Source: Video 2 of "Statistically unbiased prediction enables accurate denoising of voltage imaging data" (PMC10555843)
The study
The authors present SUPPORT, a self-supervised neural network that predicts each pixel from its neighbours in space and time, and compare it with two existing denoising methods, DeepCAD-RT and PMD, on voltage recordings and other microscopy data.

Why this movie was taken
It tests the methods on a real recording with an independent electrical record. A single neuron in the dorsal cerebellum of a larval zebrafish expresses Voltron1, a fluorescent voltage indicator that dims when voltage rises. It was imaged in vivo by light-sheet microscopy at 300 Hz with simultaneous cell-attached extracellular recording (6 kHz). Rows at left: raw, SUPPORT, DeepCAD-RT and PMD versions of the same frame; cyan boxes are enlarged in the middle column. Gray is the estimated baseline fluorescence; hot colours are the activity component (baseline minus signal). Right: electrophysiology (orange), then raw (gray), SUPPORT (blue), DeepCAD-RT (red) and PMD (purple) fluorescence traces; the white vertical line matches the printed clock, in seconds. No scale bar is shown.

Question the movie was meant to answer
How does the neuron's voltage signal appear in space and time in the raw and each processed version, and how does each compare with the electrical recording?

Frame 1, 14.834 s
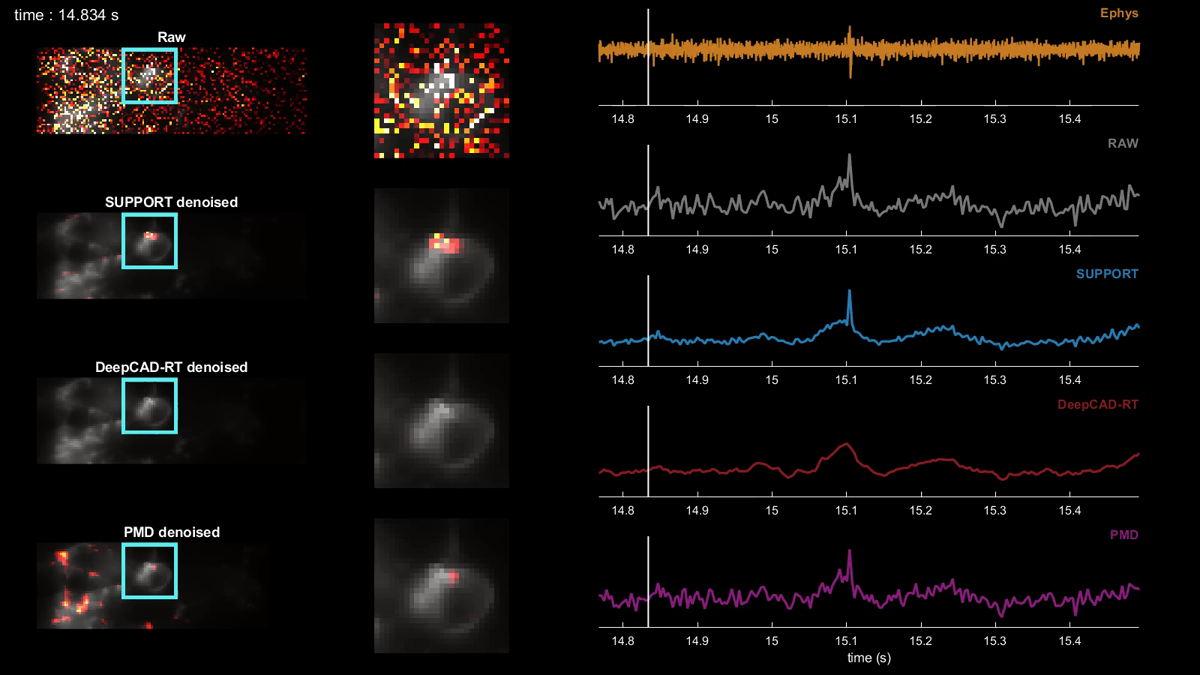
The system is one neuron in the dorsal cerebellum of a living zebrafish larva, reporting its membrane voltage through Voltron1. The indicator sits mainly in the plasma membrane, so the cell body appears as a bright rim around a dim interior, with a faint process, probably a neurite, leaving its top. Synaptic input moves the membrane up and down slowly; when depolarization reaches threshold, voltage-gated sodium channels open and fire a millisecond-scale spike. Depolarization dims Voltron1, so baseline minus signal turns it into a positive activity signal. The cell-attached electrode detects spike currents but is largely blind to slow subthreshold changes, so it can verify spikes but not the slower optical waves.

At 14.834 s the neuron is between spikes: the electrode shows only noise and the optical traces lie near baseline. SUPPORT places activity in a small patch at the top of the soma, near the process; PMD marks a few pixels there and DeepCAD-RT none. A soma this compact should be nearly isopotential, so the patch is more likely weak depolarization detected where the indicator is brightest, or residual noise, than a local voltage event. The test lies ahead, near 15.1 s, where one electrical spike coincides with a sharp optical peak on a slower rise, which DeepCAD-RT shows only as a rounded hump.

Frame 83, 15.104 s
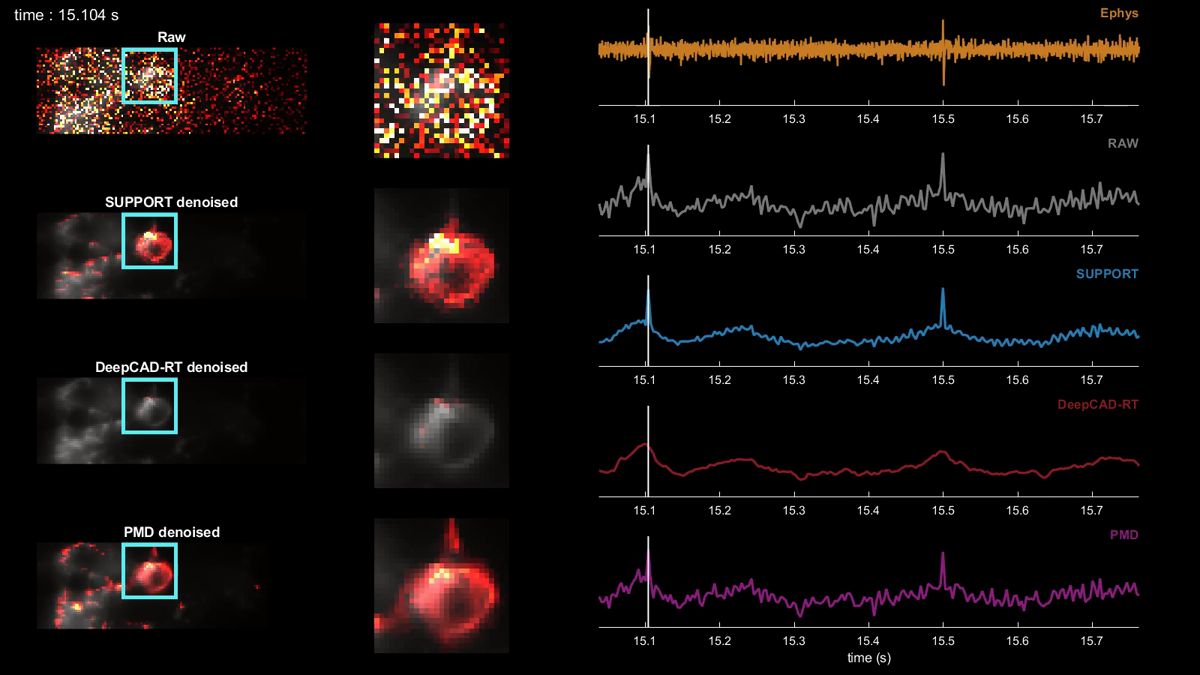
The neuron fires: a slow depolarization carries the membrane to threshold, and a spike then spreads over the whole soma. The SUPPORT trace climbs from about 15.055 s over some 45 ms to roughly 40% of the spike's height, probably from summed synaptic input, then jumps within a single 3.3 ms sample, as expected when sodium channels open regeneratively. The electrode registers its spike at the same moment, confirming the fast peak but not the slow ramp.

In SUPPORT, activity now rings the cell body and reaches the base of the process, leaving the centre weaker, as expected for a membrane indicator in a nearly isopotential soma. At 15.098 s, high on the ramp, the soma was almost blank, so these maps show the fast spike but leave out the slow depolarization beneath it. The top patch flickered between frames and is still the strongest spot during the spike, so it more likely reflects more indicator there than a local voltage event. PMD also fills the soma and shows the process more strongly. DeepCAD-RT lights only a few pixels, keeping the slow hump but losing the spike, probably by averaging across neighbouring frames.

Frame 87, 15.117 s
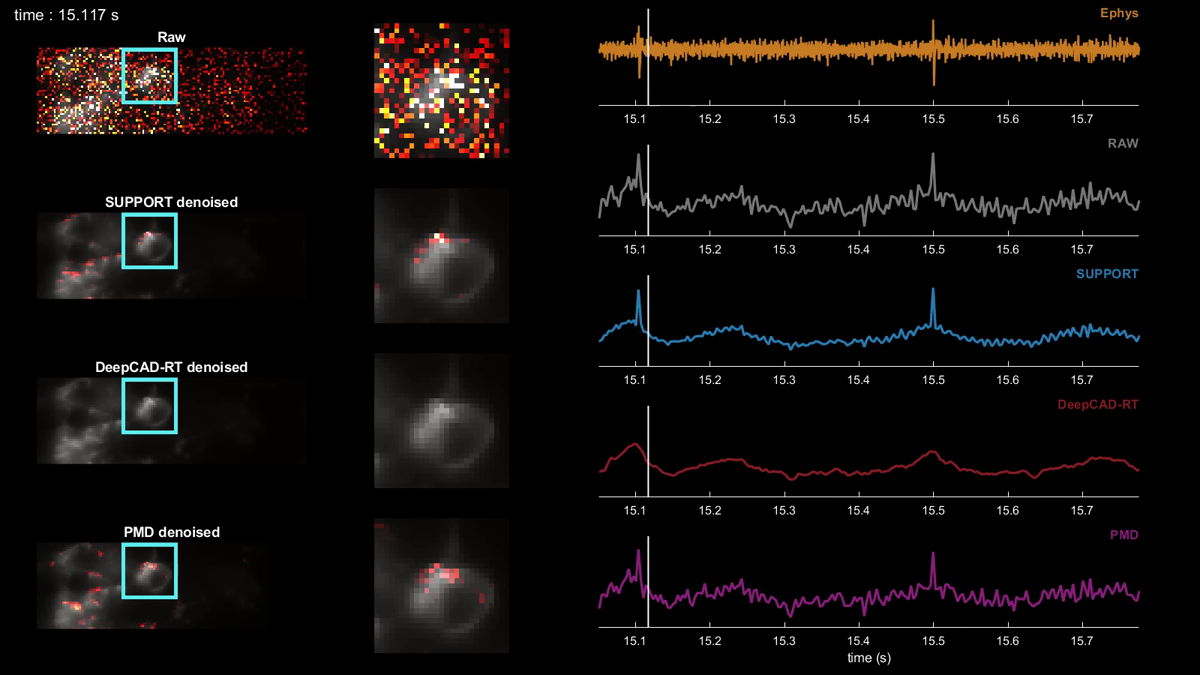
The neuron repolarizes and falls quiet: the whole-soma signal is gone within about 7 ms, too fast for passive decay of the slow ramp alone. Sodium-channel inactivation and potassium-channel opening are the probable cause, though the movie shows no currents. The SUPPORT trace drops below the level from which the spike rose, then sinks more slowly toward a trough near 15.14 s. The spike therefore ends with the depolarization that carried it, perhaps because potassium current outlasts the spike or synaptic input fades. No clear undershoot below the other troughs shows an afterhyperpolarization.

The electrode records no second spike, so the small patch back at the top of the soma in SUPPORT and PMD at 15.117 s is not renewed firing. It vanished and returned within milliseconds, which favours residual noise where the indicator is brightest; agreement between methods is weak support, since both process the same noisy pixels. DeepCAD-RT's hump declines gradually through the repolarization, supporting temporal smoothing.

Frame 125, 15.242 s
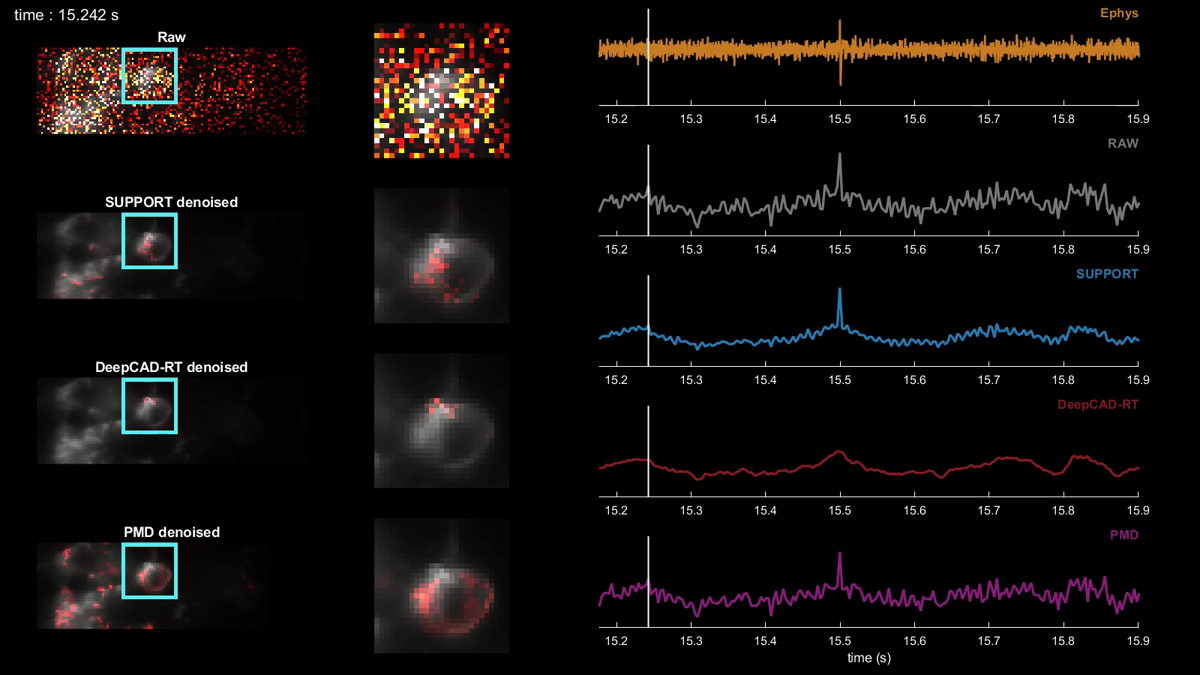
The neuron depolarizes again without firing. From the trough near 15.14 s the membrane climbs for about 100 ms to a low crest at 15.242 s, and the SUPPORT trace then falls toward a new trough near 15.31 s. This is probably a swell of summed synaptic input, though slow intrinsic currents could contribute. The electrode shows no spike, and the crest stays below the level from which the 15.104 s spike rose, so sodium channels probably never opened in sufficient number to become regenerative. The raw trace carries the same hump, so denoising did not create it, but the electrode cannot exclude a slow optical cause such as motion.

At the crest SUPPORT marks one flank and the lower soma, PMD much of the rim, and DeepCAD-RT only the top. None of these patterns is a reliable picture of the swell. The soma was nearly blank on the higher ramp at 15.098 s, so the displayed baseline probably follows slow voltage changes and subtracts them, leaving fast residue and noise. DeepCAD-RT's trace follows this slow wave well, so its loss is specific to fast spikes.

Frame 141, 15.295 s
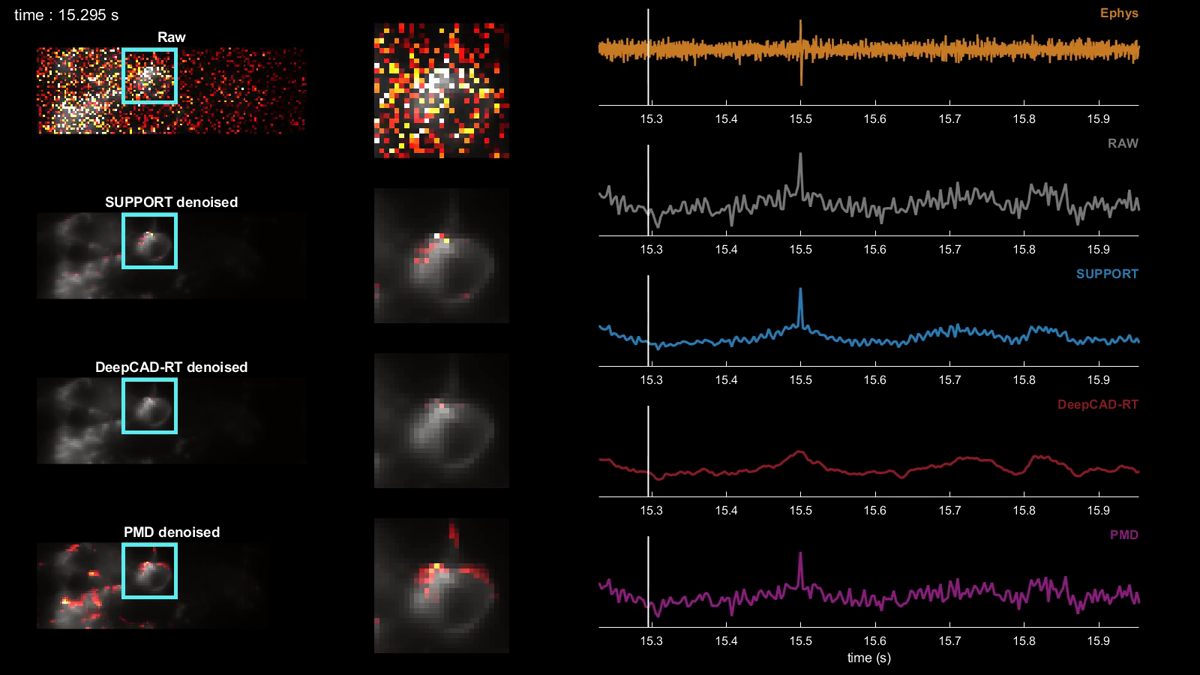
The neuron repolarizes from its failed climb and settles toward rest without firing. The SUPPORT trace falls over about 55 ms to near its trough, and the electrode shows no spike. This is far slower than the few-millisecond collapse after the 15.104 s spike, as expected if synaptic drive fades and the membrane drifts down, though inhibition could contribute. The raw trace falls too, and DeepCAD-RT again follows the slow wave.

The activity at the top of the soma flickers during this fall rather than growing against it. In SUPPORT and PMD it spreads along the upper rim at 15.282 s, shrinks at 15.289 s and spreads again at 15.295 s, when PMD also marks part of the process. A patch that changes this much between frames, while the cell's voltage drifts smoothly, is probably residual noise on the brightest membrane; a local depolarization is unlikely in so compact a soma.

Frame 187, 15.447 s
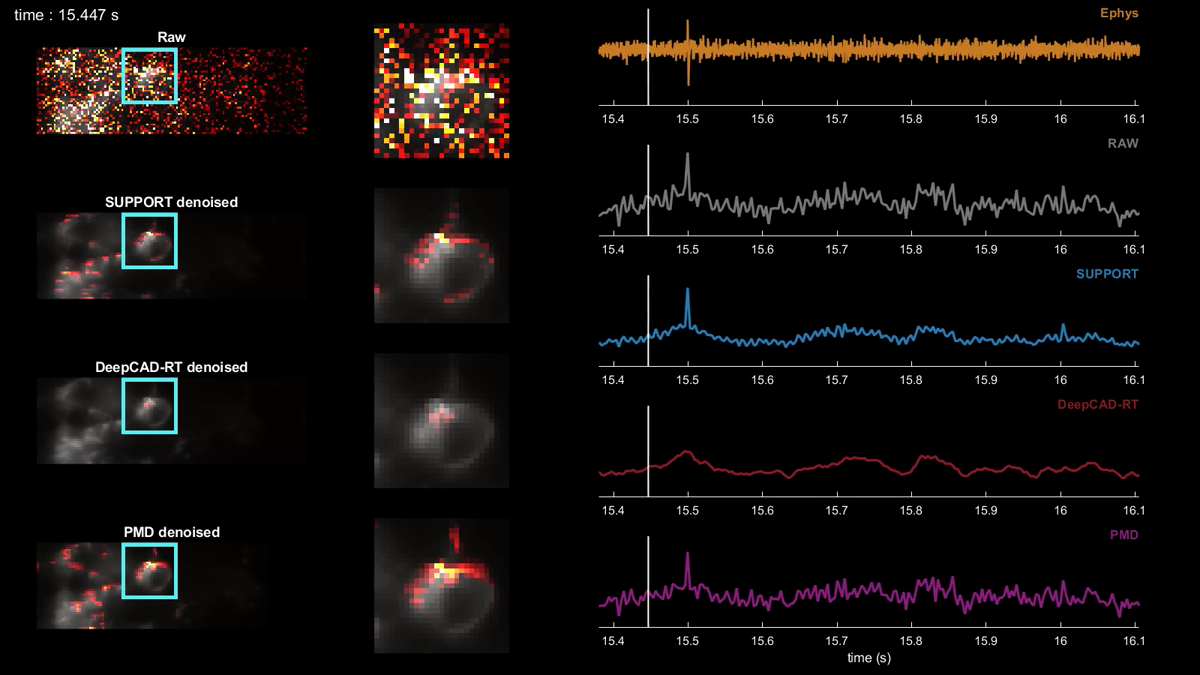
The neuron rests for about 100 ms, then begins another climb toward threshold. SUPPORT stays low and nearly flat from about 15.30 to 15.41 s, then rises gradually, with DeepCAD-RT sharing the slow turn upward and the electrode still silent. Summed synaptic input or a slow intrinsic current probably drives this climb, and the trace is the only evidence for it.

The maps do not show the climb spreading over the cell. In SUPPORT, activity marks the upper rim at 15.434 s, nearly clears at 15.440 s and marks both flanks, the lower rim and the base of the process at 15.447 s, while the trace rises only slightly. Patches in neighbouring tissue light and dim in the same SUPPORT frames, so a frame-wide fluctuation, probably from the processing, contributes to the pattern. The top of the soma keeps flickering through the quiet period, even in DeepCAD-RT, which fits noise where the membrane is brightest rather than a lasting change in brightness or voltage.

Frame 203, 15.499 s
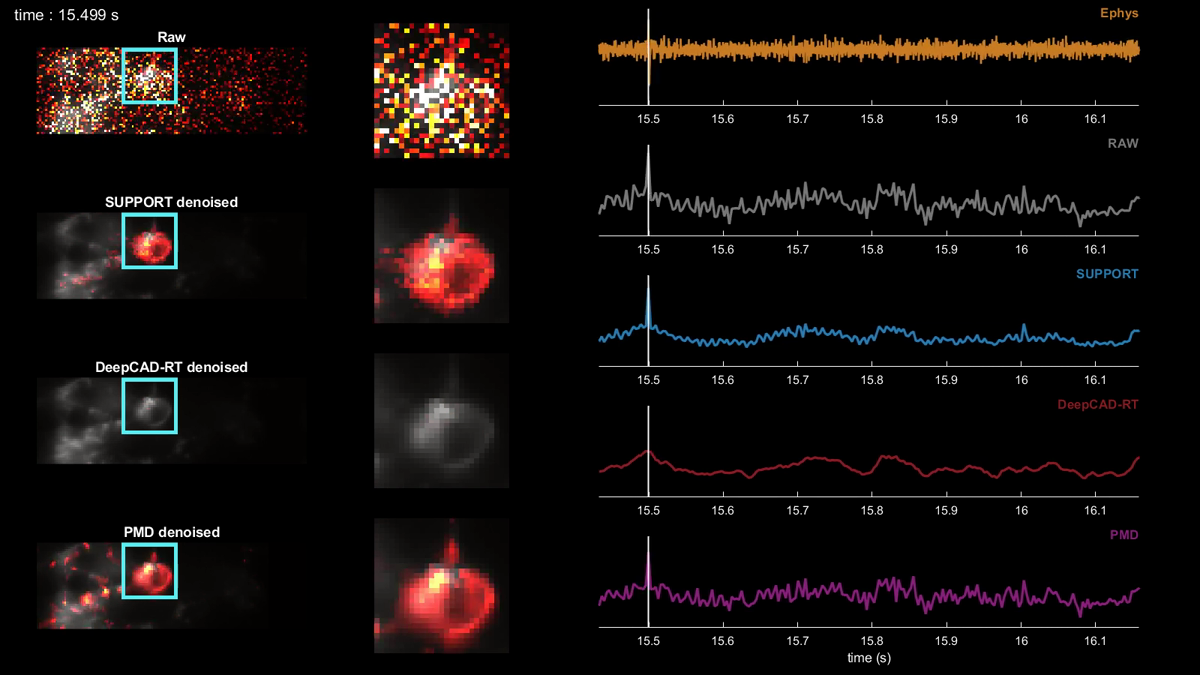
The neuron reaches threshold again and fires its second electrically confirmed spike in this stretch, about 395 ms after the one at 15.104 s. Activity marks little beyond the top of the soma at 15.493 s, yet fills the cell body in SUPPORT and PMD at 15.499 s. That jump within about 6 ms, on a ramp tens of milliseconds long, fits regenerative sodium-channel opening after slow depolarization, probably synaptic. Neighbouring tissue shows only scattered patches, which argues against a field-wide dimming.

This spike rises from a lower level than the first, about the height of the swell near 15.24 s that failed. The level of slow depolarization alone therefore does not decide firing; a last fast input between samples, or a threshold that shifts with channel inactivation, could tip the cell over.

The rim looks stronger than the interior on one side, as expected for a membrane indicator. PMD also marks the process, but it does so between spikes too, so this does not establish that depolarization extends into it. In SUPPORT the strongest signal now lies along the brighter flank, below the old top patch, so that patch probably is not where spikes start. DeepCAD-RT's map is blank although its smoothed trace crests.

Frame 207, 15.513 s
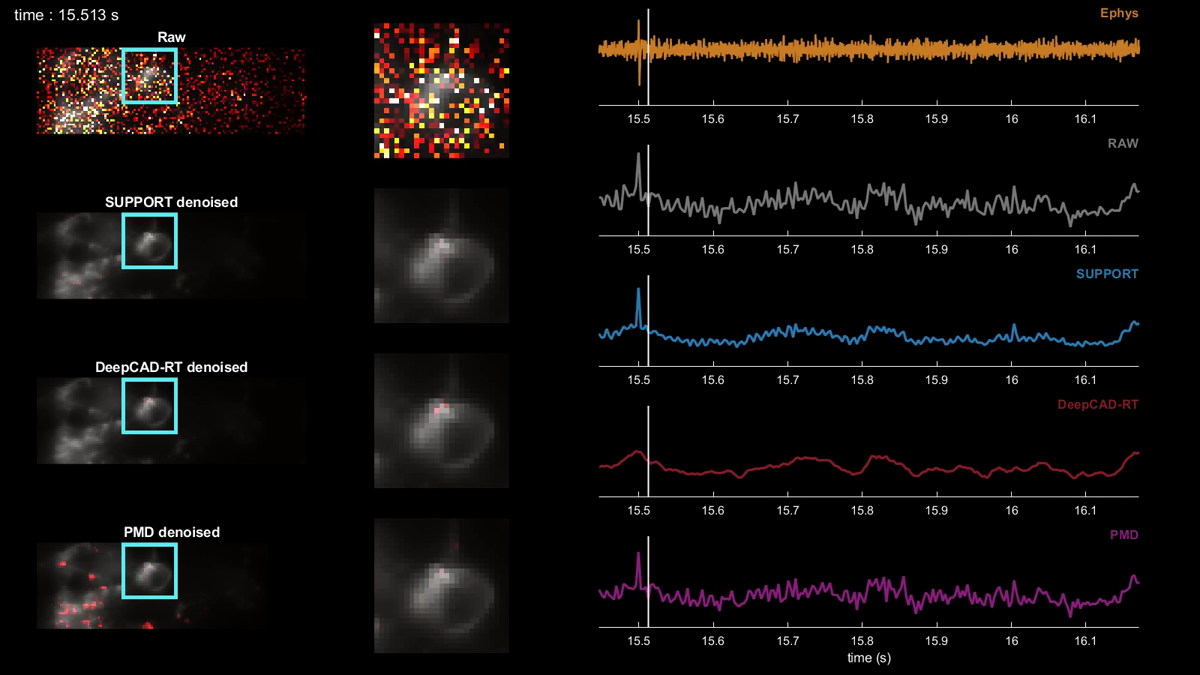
The neuron repolarizes within about 7 ms of its second spike: at 15.506 s most of the soma has already lost its activity in SUPPORT and PMD. Sodium-channel inactivation and potassium-channel opening are again the probable cause. The electrode shows no second spike, so the cell fires once rather than in a burst.

The slow depolarization outlasts this spike. The SUPPORT trace returns near the level from which the spike rose, then declines to baseline over roughly 55 ms, whereas after the 15.104 s spike it dropped below that level. Synaptic drive, or a slow inward current, probably fades gradually here. The nearly blank SUPPORT and PMD maps at 15.513 s therefore do not show rest; like the blank map on the first spike's ramp, they omit slow depolarization.

The top of the soma stays active at 15.506 s, then nearly clears by 15.513 s in SUPPORT and PMD. It comes and goes in the same way before the spike, so it probably reflects noise rather than a residue of firing. DeepCAD-RT marks this spot both before and after the spike but not during it, so its patch does not follow the spike voltage.

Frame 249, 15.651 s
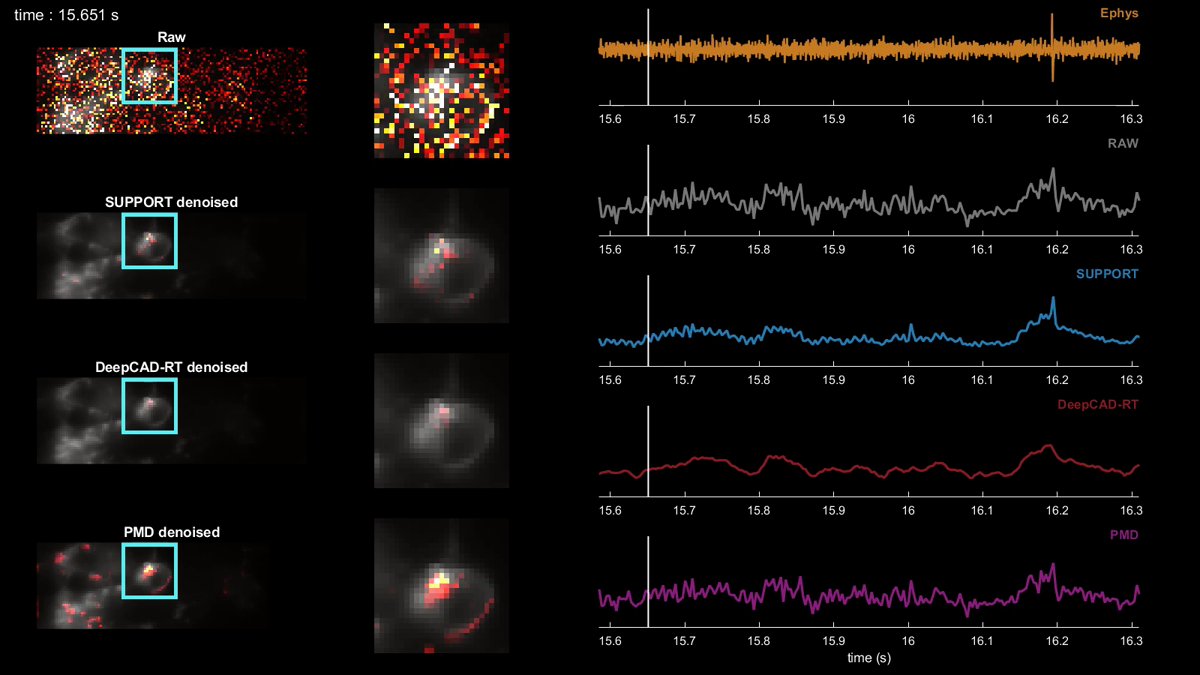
The neuron finishes its slow repolarization, rests, and begins another subthreshold climb. SUPPORT's trace falls until about 15.56 s, stays low to about 15.63 s, and is turning upward at 15.651 s. The raw trace and DeepCAD-RT follow this slow course, and the electrode is silent. Synaptic drive or a slow inward current probably faded and is now returning weakly.

The maps carry little of this slow course. SUPPORT and PMD light the brighter flank at 15.585 s, when the trace is near its trough; in SUPPORT this shrinks to the top of the soma by the next sampled frame, and by 15.605 s it is small in PMD too. It spreads again at 15.651 s. Changes this brief, with the slow voltage steady or barely rising, favour residual noise on the brightest membrane, so these patches cannot locate synaptic input.

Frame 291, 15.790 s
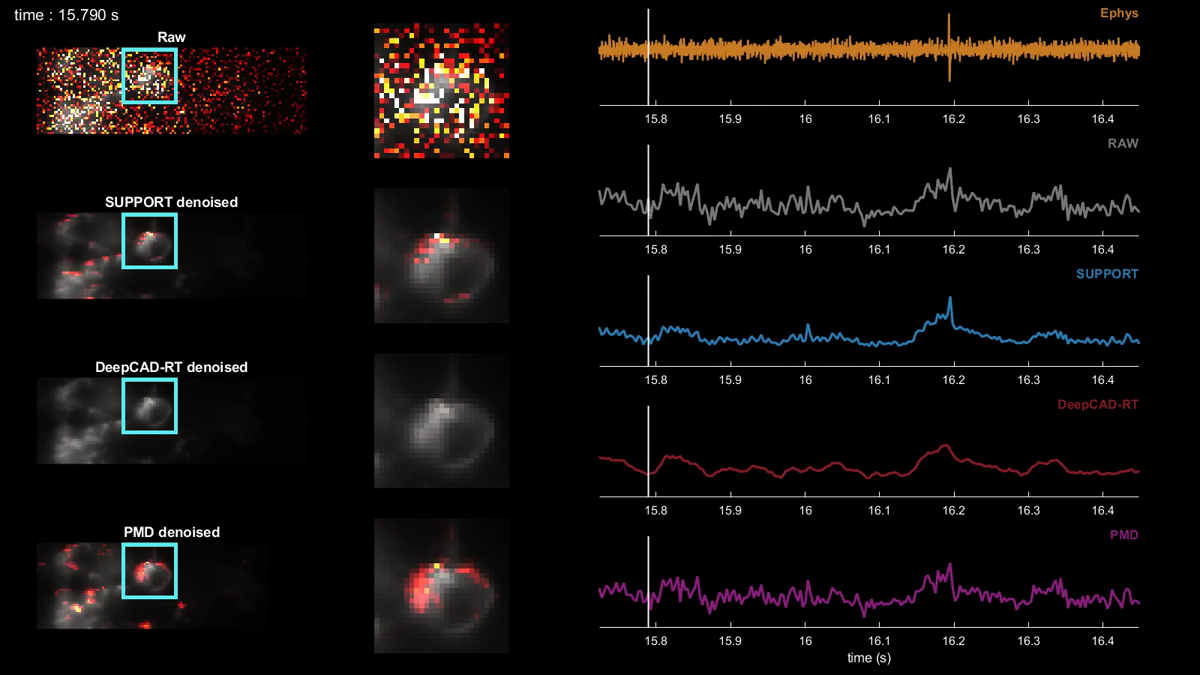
The neuron completes one small depolarization and relaxes without firing. SUPPORT's trace crests near 15.71 s at about the same level from which the second spike rose, though below the foot of the first, then sinks over about 80 ms to a trough near 15.79 s. The electrode stays silent, so the same slow depolarization can fire the cell once and fail another time. Spiking here probably also needs a brief extra input, or depends on how many sodium channels remain available. A rise and fall this slow is probably synaptic drive or a slow intrinsic current waxing and waning. The raw and DeepCAD-RT traces share it, though motion remains possible.

The maps neither follow nor oppose this wave. In SUPPORT, activity spreads over the rim at 15.671, 15.710 and 15.730 s and again at the trough at 15.790 s, and between these moments shrinks to the top of the soma or nearly clears. Neighbouring patches appear at 15.790 s as well. A fast ripple of roughly 10 ms also rides on the SUPPORT and raw traces. It is too regular and too fast to be this cell's firing, and could come from vibration or illumination, so a single map may catch this flicker rather than the slow wave.

